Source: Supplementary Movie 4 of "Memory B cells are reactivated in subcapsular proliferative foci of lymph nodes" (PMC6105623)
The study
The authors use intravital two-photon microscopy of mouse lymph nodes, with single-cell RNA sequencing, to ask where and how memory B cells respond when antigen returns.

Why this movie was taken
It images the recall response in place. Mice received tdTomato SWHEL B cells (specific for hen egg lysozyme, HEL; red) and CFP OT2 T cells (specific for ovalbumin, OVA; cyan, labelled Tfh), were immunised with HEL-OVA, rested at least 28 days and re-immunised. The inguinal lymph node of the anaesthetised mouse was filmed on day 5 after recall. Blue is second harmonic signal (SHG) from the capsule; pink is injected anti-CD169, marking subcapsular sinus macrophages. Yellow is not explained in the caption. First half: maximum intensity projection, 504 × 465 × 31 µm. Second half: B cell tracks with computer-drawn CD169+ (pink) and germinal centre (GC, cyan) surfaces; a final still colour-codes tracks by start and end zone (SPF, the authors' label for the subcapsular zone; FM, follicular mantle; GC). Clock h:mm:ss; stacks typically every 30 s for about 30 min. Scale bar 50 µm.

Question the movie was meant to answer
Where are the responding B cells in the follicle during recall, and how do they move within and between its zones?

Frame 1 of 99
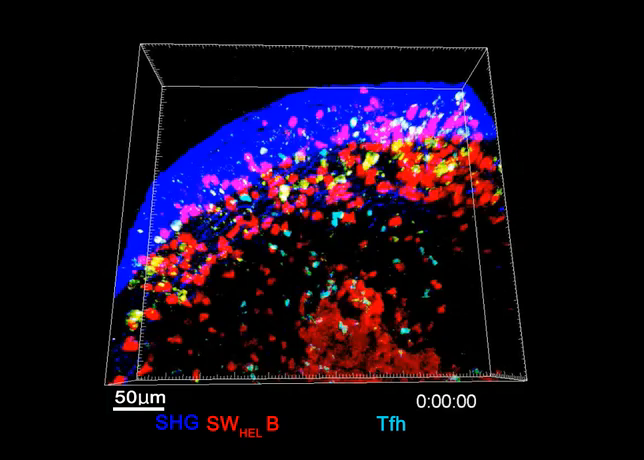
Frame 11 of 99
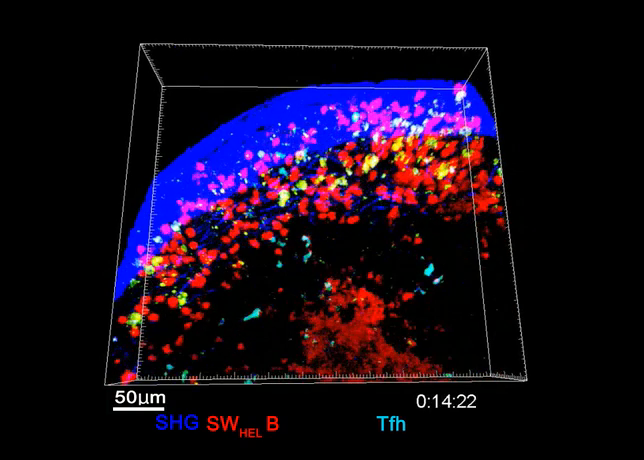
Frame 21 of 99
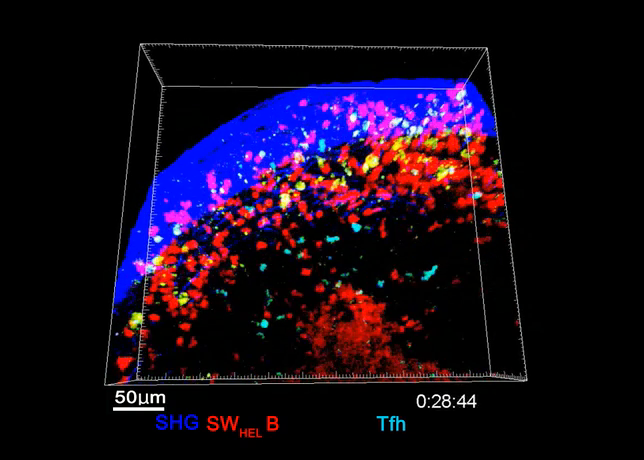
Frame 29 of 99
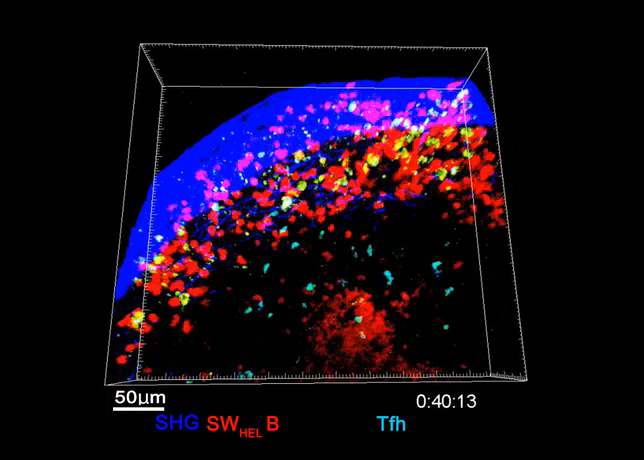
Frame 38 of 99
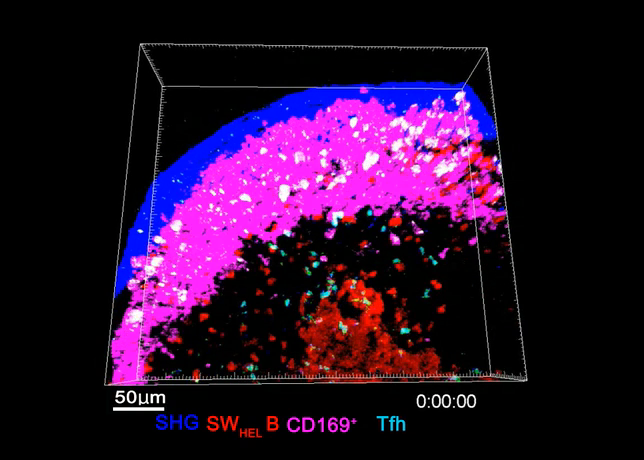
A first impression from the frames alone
Crowded stretches of subcapsular B cells coincide with clusters of the stationary cells carrying the unexplained signal. The frames show mobile tdTomato+ B cells packed most densely where the stationary cells are most numerous. A second crowd at the other end of the band also contains such cells, while the fibre-rich stretch between has fewer of both. B cells change neighbours around these fixed bodies for 40 minutes. Inference: the fixed cells may be local hubs, for example antigen-displaying macrophages that hold B cells, or plasma cells produced where the response is strongest. In a companion movie this signal marked Blimp-1+ cells. The first reading makes them a cause of crowding and the second a product.

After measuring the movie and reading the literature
Fixed glowing cells sit where B cells crowd
In one film of a mouse lymph node responding to a repeat vaccine, unmoving yellow cells, probably naturally glowing macrophages, are most numerous in the most crowded stretch of B cells, and B cells are somewhat denser within about touching distance of them, but whether these cells attract or hold B cells is untested.

Three tests this finding needs could not be run: separated colour channels for the fixed cells, tracks of B cells around each one, and a second comparable movie. The available proxy in Movie 6, where yellow is Blimp-1, came out against it (rho=-0.02 and 0.13 over 10 bins).

When antigen returns, memory B cells gather under the lymph-node capsule among CD169+ macrophages. The first reader saw that the most crowded stretch also holds most of the fixed yellow bodies. The bodies are real: their mask overlaps itself far above chance even after 40 minutes, while the red mask largely changes. Of 32 bodies, 16 lie in the last three of 12 bins and none in the two fibre-rich gap bins. The correlation ranges from 0.39 to 0.74 with the measure. Without the right cluster it is 0.16 for occupancy and 0.66 (p=.08) for moving or staying blobs. So the dense stretch is confirmed; the second crowd is uncertain.

Do the bodies hold B cells? Red blobs are denser within about one cell diameter. Artificial holes reproduce the closest excess but not all of the next bin (0 of 22 shifts). Further out the evidence conflicts: three comparisons show nothing at 7-11 px, although recruiting 10% of moving cells is detected; the hole comparison shows a small excess there, against a null that may run low. Turnover is lower near bodies, and more cells stay near them outside the dense stretch but not steadily within it. A contact effect is possible; holding and its cause are untested.

What are they? Probably autofluorescent macrophages. Where CD169 staining has gaps, 638 of 640 yellow pixels carry its colour against 2,123 of 3,162 red-cell pixels, in one frame, by pixel and not by cell. The paper points to autofluorescent macrophages in Fig. 4d and introduces its Blimp-1 reporter after this movie. But plasma cells arrested on macrophages could look alike in projection, and hue does not separate them.

The source covers most of this: its Methods define the focus by B cells clustering around CD169+ cells, and it reports arrested Blimp-1+ cells and slower memory B cells near macrophages. It shows no per-body analysis in the parts read. PMC9072412 shows prolonged, calcium-raising contacts with the same macrophages.

Limits: one compressed, saturated projection 31 um thick, and drift correction on non-motile macrophages. Verdict: co-location partly confirmed, macrophage identity likely, hub role undecided and unlikely beyond touching range, low novelty.

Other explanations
Identity and effect are separate questions. 
IDENTITY. (1) Plasma cells, product of the crowd, about 15%. For: Movie 6 yellow cells are fixed, clustered and subcapsular, hue overlaps (median G/R .97 main, .93 Movie 6), and plasma cells on macrophages would also look CD169-coloured in projection. Against: Movie 4 apparently lacks the reporter (inference); Blimp-1+ clusters in Movie 6 do not track red density. (2) Bleed-through or overlap of bright red and cyan cells, about 5%. Against: persistence in place for 40 min. (3) Other, about 10%. Macrophages carrying engulfed tdTomato/CFP are counted within macrophage identity; no direct evidence. 
EFFECT. (4) Macrophage hubs that hold B cells, about 20%. For: 5-7 px excess after the hole control (0 of 22 shifts as high) and a possible 7-11 px excess; depletion at 15-20 px, which the recruitment control also produces; lower turnover near bodies and more staying near bodies outside the dense stretch. The paper reports slower memory B cells near SCS macrophages. Against: no 7-11 px excess in checks although 10% recruitment is detected; no steady slowing in the dense stretch. In frame 38 most CD169 colour is not yellow (by eye), so yellow would be a subset. Untested: tracks, speed, turning angle, depth. The remaining 20% is undecided.

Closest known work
Nearest: the source, PMC6105623 (opened): B cells cluster around CD169+ macrophages, Blimp-1+ cells arrest on them, autofluorescent macrophages noted. Left as new: only the per-body test in one movie, a touching-range excess of uncertain cause. Nearest other: PMC9072412 (opened, passages): B cells leaving germinal centres make prolonged contacts with CD169+ SCS macrophages, with calcium signals and 'clusters of FRET-positive B_EM in contact with SCS macrophages'; primary response, labelled macrophages, contact shown directly. PMC4358226 (opened, passages): lymph-node macrophages identified by autofluorescent signal in two-photon imaging; tumour antigen. PMC6804911 (opened, passages): comment restating the subcapsular niche. PMC6413714 and PMC11331050 (search openings only): SCS macrophages and B cells.

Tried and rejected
A circle fit of the band failed, so the along-band and distance numbers of a check were discarded for a straightened spline; the body colours of a check do not depend on it. Pixel occupancy by distance looked strongly positive (.456 vs .412 and .447 vs .391 nearest, p=0), while pixels with occupancy under .75 gave .267 vs .265; both are confounded by masking and crowding. Thin rims were tested and not found: 91-94% of near blobs are full-size. Synthetic holes showed peak detection creates the 3-5 px excess. Whole-band CD169 positivity had little contrast, so it was repeated where staining has gaps. Not done: tracks and turning angles (about 86 s per displayed frame), per-body CD169 count, CD169 test on Movie 6 Blimp-1+ cells.

